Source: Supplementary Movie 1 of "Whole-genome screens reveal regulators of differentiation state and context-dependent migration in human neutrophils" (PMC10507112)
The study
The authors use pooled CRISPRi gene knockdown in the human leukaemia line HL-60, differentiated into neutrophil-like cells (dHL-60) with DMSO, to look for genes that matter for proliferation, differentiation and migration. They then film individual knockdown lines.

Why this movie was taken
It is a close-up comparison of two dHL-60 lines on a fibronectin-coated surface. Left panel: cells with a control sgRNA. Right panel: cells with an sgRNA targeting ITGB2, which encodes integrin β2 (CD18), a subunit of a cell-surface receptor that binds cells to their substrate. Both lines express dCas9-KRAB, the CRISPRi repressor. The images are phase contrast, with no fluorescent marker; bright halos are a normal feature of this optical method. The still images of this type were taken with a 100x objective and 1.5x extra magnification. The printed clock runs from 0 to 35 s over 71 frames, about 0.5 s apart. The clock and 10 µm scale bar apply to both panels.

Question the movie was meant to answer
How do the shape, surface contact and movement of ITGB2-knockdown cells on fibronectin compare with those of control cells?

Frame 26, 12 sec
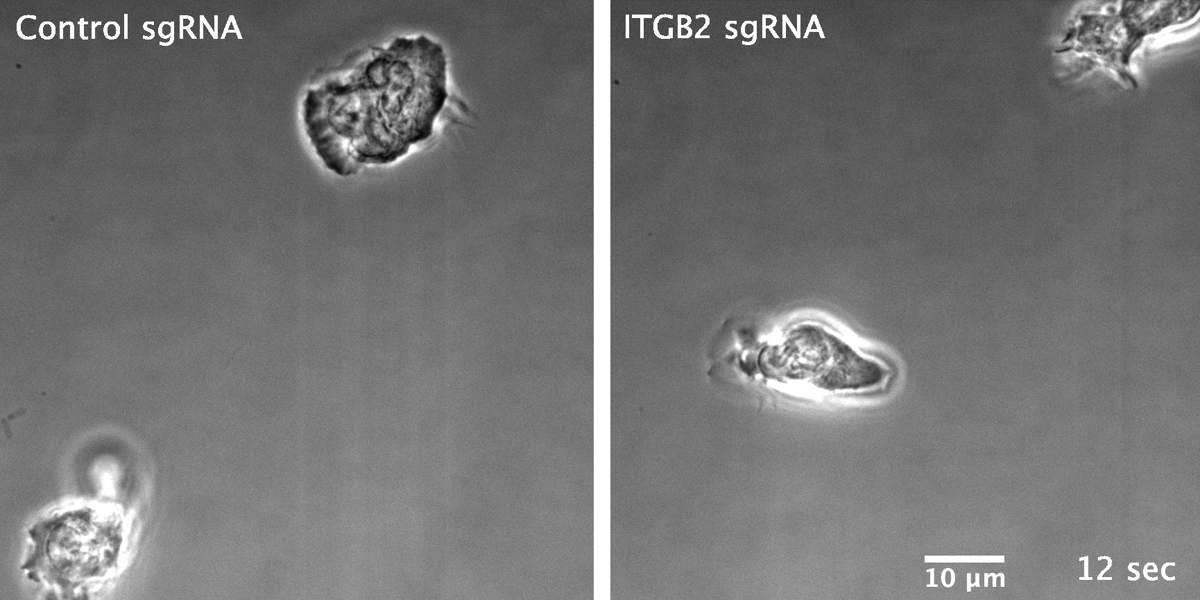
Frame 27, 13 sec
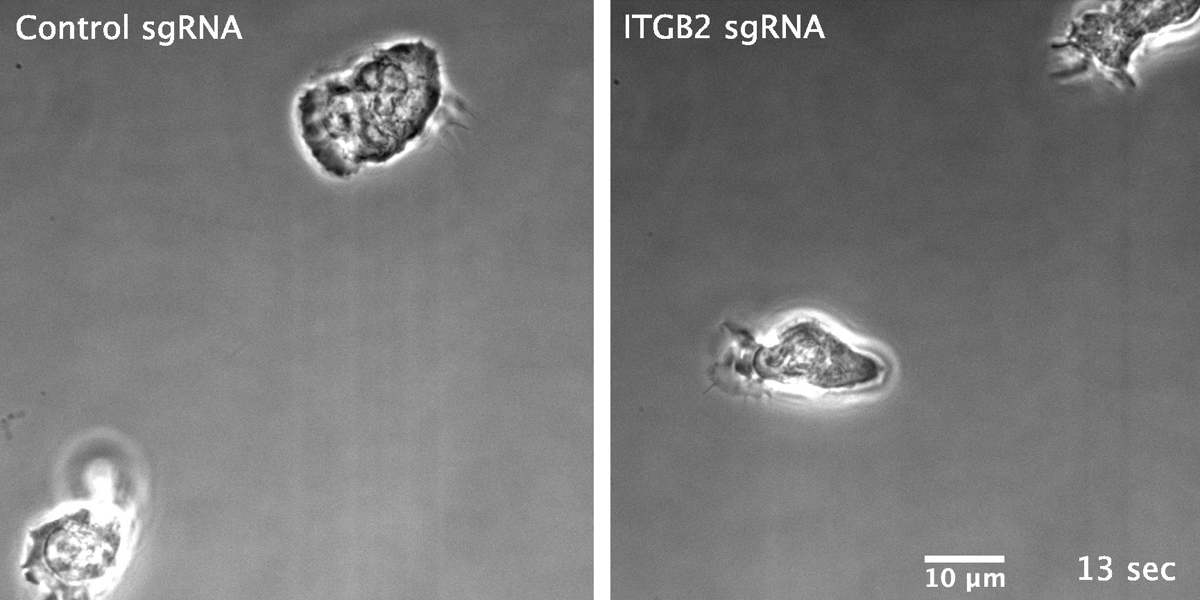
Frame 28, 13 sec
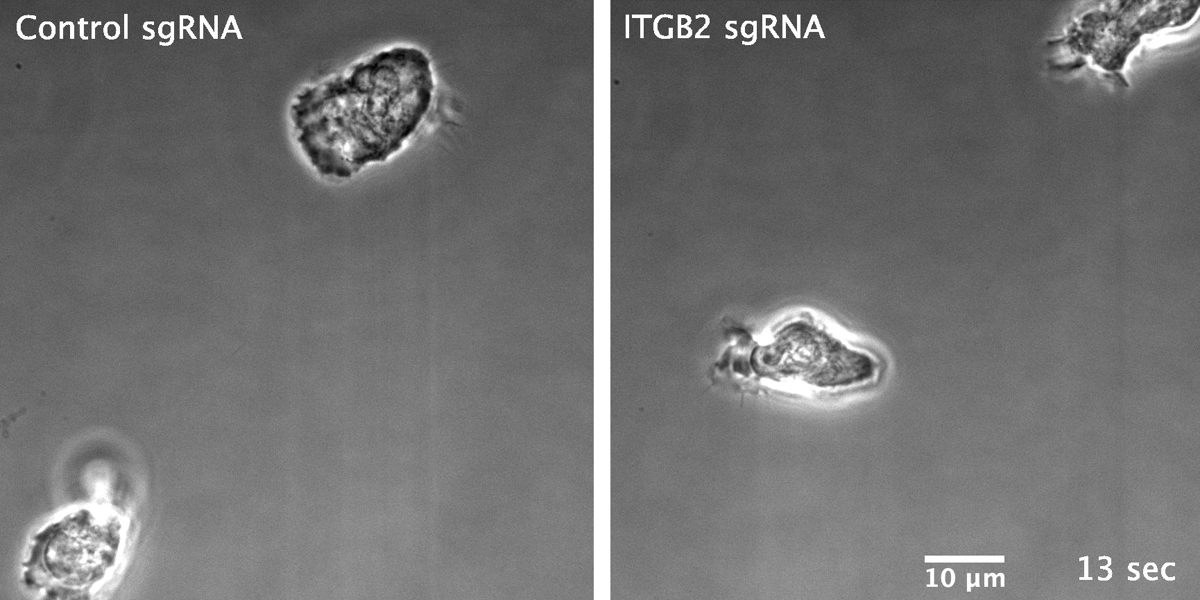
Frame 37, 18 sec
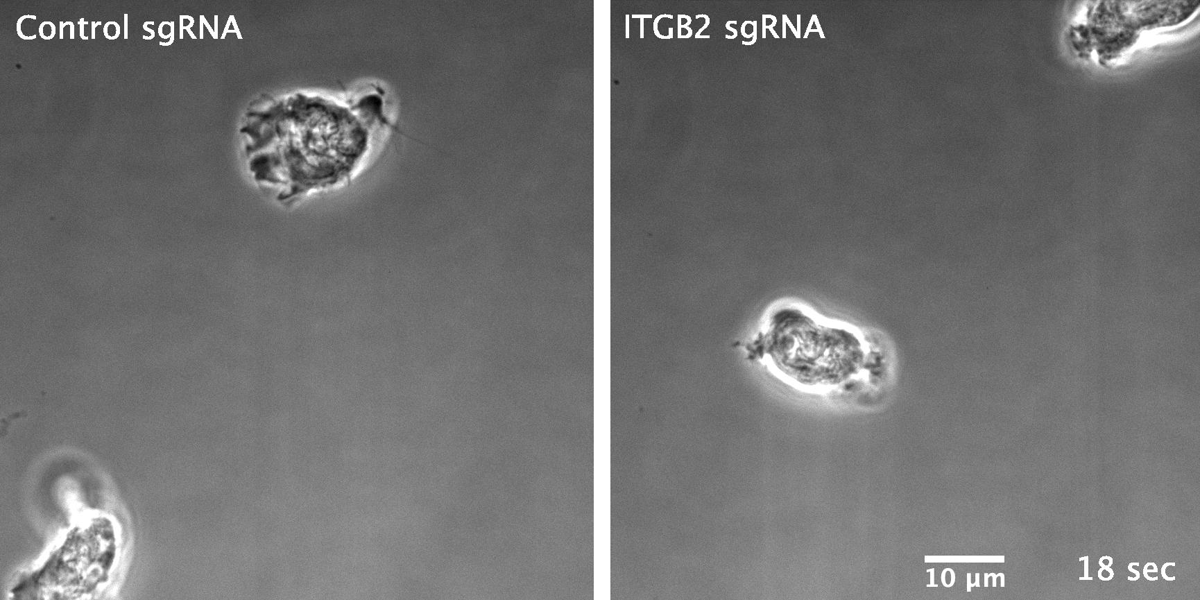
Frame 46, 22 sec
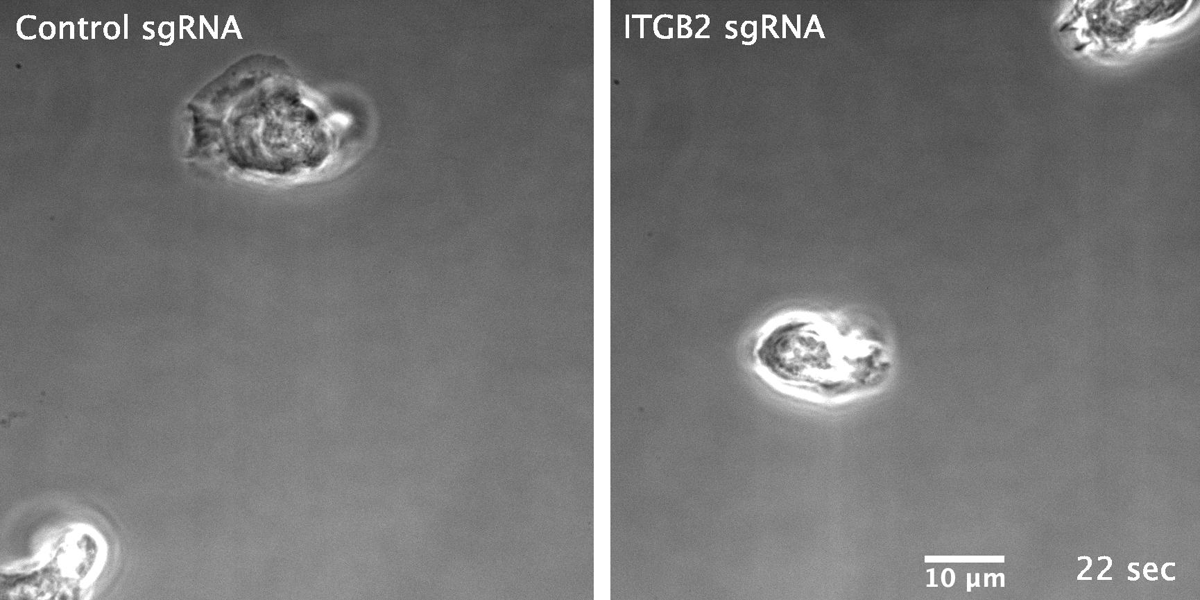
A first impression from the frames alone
A second front starts at the old rear before the first front collapses. Seen: the smooth end ruffles at about 15 s while the tuft still exists; the tuft shrinks to a spike by 17-18 s and is gone by about 20 s; later protrusion stays on the new side. Established: competing fronts normally suppress one another. Inference: a poorly attached front may lose the feedback that keeps it dominant, so β2 could help maintain polarity; spontaneous turning or incomplete differentiation are alternatives. One cell cannot assign the cause.

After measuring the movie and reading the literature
Weakly attached neutrophil-like cell swaps front and rear
In one loosely attached neutrophil-like cell with the adhesion gene ITGB2 turned down, ruffling begins at the old tail while the old front is still shrinking and later protrusion stays at the new end, but one cell cannot show that the missing integrin is the cause.

One cell cannot tell us whether ITGB2 loss causes front switching, and no test of that can be run on this material. What can be checked is the event itself.

A migrating neutrophil usually keeps one ruffling front and one smooth rear. The single scorable ITGB2-knockdown cell (1 of 1; the other is cropped) exchanges them. Its left front spreads as a thin, out-of-focus sheet, condenses into a dark tuft and shrinks away, while the smooth right end darkens, becomes jagged and throws out ruffles. Left fine structure peaks at frame 28 and falls to 72% at frame 31 and 8% at frame 36; other windows give 64-80% at frame 31. The right cap grows from frame 25-26 to 32-33 in 15 of 15 settings, and its edge looks serrated from frame 31. The ends therefore overlap for several frames. Whether the second began before the first started to fail is not settled: clear ruffling comes after the tuft begins to shrink, while the earlier darkening could be real activity, thickness or focus.

One of my own measurements needed correcting. The whole-cell centroid reverses, but it includes the tuft. With thin protrusions removed, the body steps back only 1.6 µm and stalls. Protrusion changed ends; sustained travel in the new direction is not shown. The tracked control cell keeps one front and moves 36.8 µm net on 40.4 µm, 0 of 1.

I favour ordinary repolarisation in a cell whose front gained little grip. The authors call this cell detached and floating and measure reduced adhesion. A loosely attached LAMTOR1-panel cell relocates its protrusion too, but a spread FLCN cell also shows two active ends, so loose attachment is not required. In 3D collagen the ITGB2 line's persistence does not differ significantly from control (Fig. 8d), which argues against a general β2 polarity role.

The paper plots the 2D population effect, persistence near zero against about 0.4 (Fig. 5d), and pictures a similar change of ends in Supp. Fig. 5a without comment. The nearest opened study shows driven reversals in dHL-60 with the rear turning into a front before the old front responds (PMC8595366). What remains is an undriven example in one knockdown cell.

Cautions: the same control footage has a twofold different clock in Movie 2, and Supp. Fig. 5b appears to show that footage in reverse order. The overlap depends on neither.

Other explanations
(1) Front switching as in any dHL-60 cell, unrelated to adhesion or knockdown (about 0.25). For: reversals and local Rac feedback are documented in dHL-60; spread FLCN cell with two ends. Against: 0 of 1 tracked control cell switches, a sample of one. (2) β2 signalling, separate from adhesion, maintains one front (about 0.05). For: reduced 2D persistence. Against: adhesion is fully confounded, and in 3D collagen sgITGB2 speed and persistence are not significantly different (Fig. 8d). (3) Tumbling or focal change of a floating cell as the sole cause (about 0.05). For: out-of-focus lobe at frames 47-56; part of the cap darkening could be focus. Against: axis and interior stay in place over frames 28-36 while both tips change step by step. (4) Incomplete differentiation: not testable here. (5) Time-reversed display: Supp. Fig. 5b appears to show the Movie 2 footage in opposite order (a check against 19-21). Trailing fibres behind both control cells support the movie order; the ITGB2 panel has no independent proof. Reversal would exchange first and second, not remove the overlap.

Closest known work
Nearest opened paper: PMC8595366 (opened in part). dHL-60 cells in channels reverse when the rear is stimulated; the rear takes front character first and the old front responds only when the cell is stretched. Same: rear becomes front with overlap of ends. Different: optogenetic, confined, not ITGB2-depleted. Left as new: one undriven example in an ITGB2-knockdown cell, without a shown cause. PMC10507112 (source, opened): same movie and the population-level persistence loss; no subcellular description. PMC10553818 (opened in part): local Rac negative feedback and switching between stimulated sites in dHL-60; no adhesion test in the passages read. PMC4900667 (opened in part): tension limits secondary fronts; neutrophils do not need adhesion to polarise, and membrane tension did not change over a 10-fold fibronectin range, which counts against a tension route from poor attachment. PMC10150694 (not opened; abstract): competing dHL-60 fronts at forks commit late. Searches for β2/CD18 loss with front switching and reversal on low adhesion gave no direct match; titles and abstracts only.

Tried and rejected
Duplicates, splices and drift: none found. Whole-mask centroid as proof of reversed travel: rejected, because it includes the tuft; stripped body shows only a 1.6 µm back-step. Right-window texture and automated edge roughness: unusable, so onset of serration is by eye. Interior-shift tracking: script error, not completed. Second ITGB2 cell as a repeat: cropped. Movie 2 control as independent: same footage. Whole-movie time reversal: considered, control trailing fibres favour movie order.

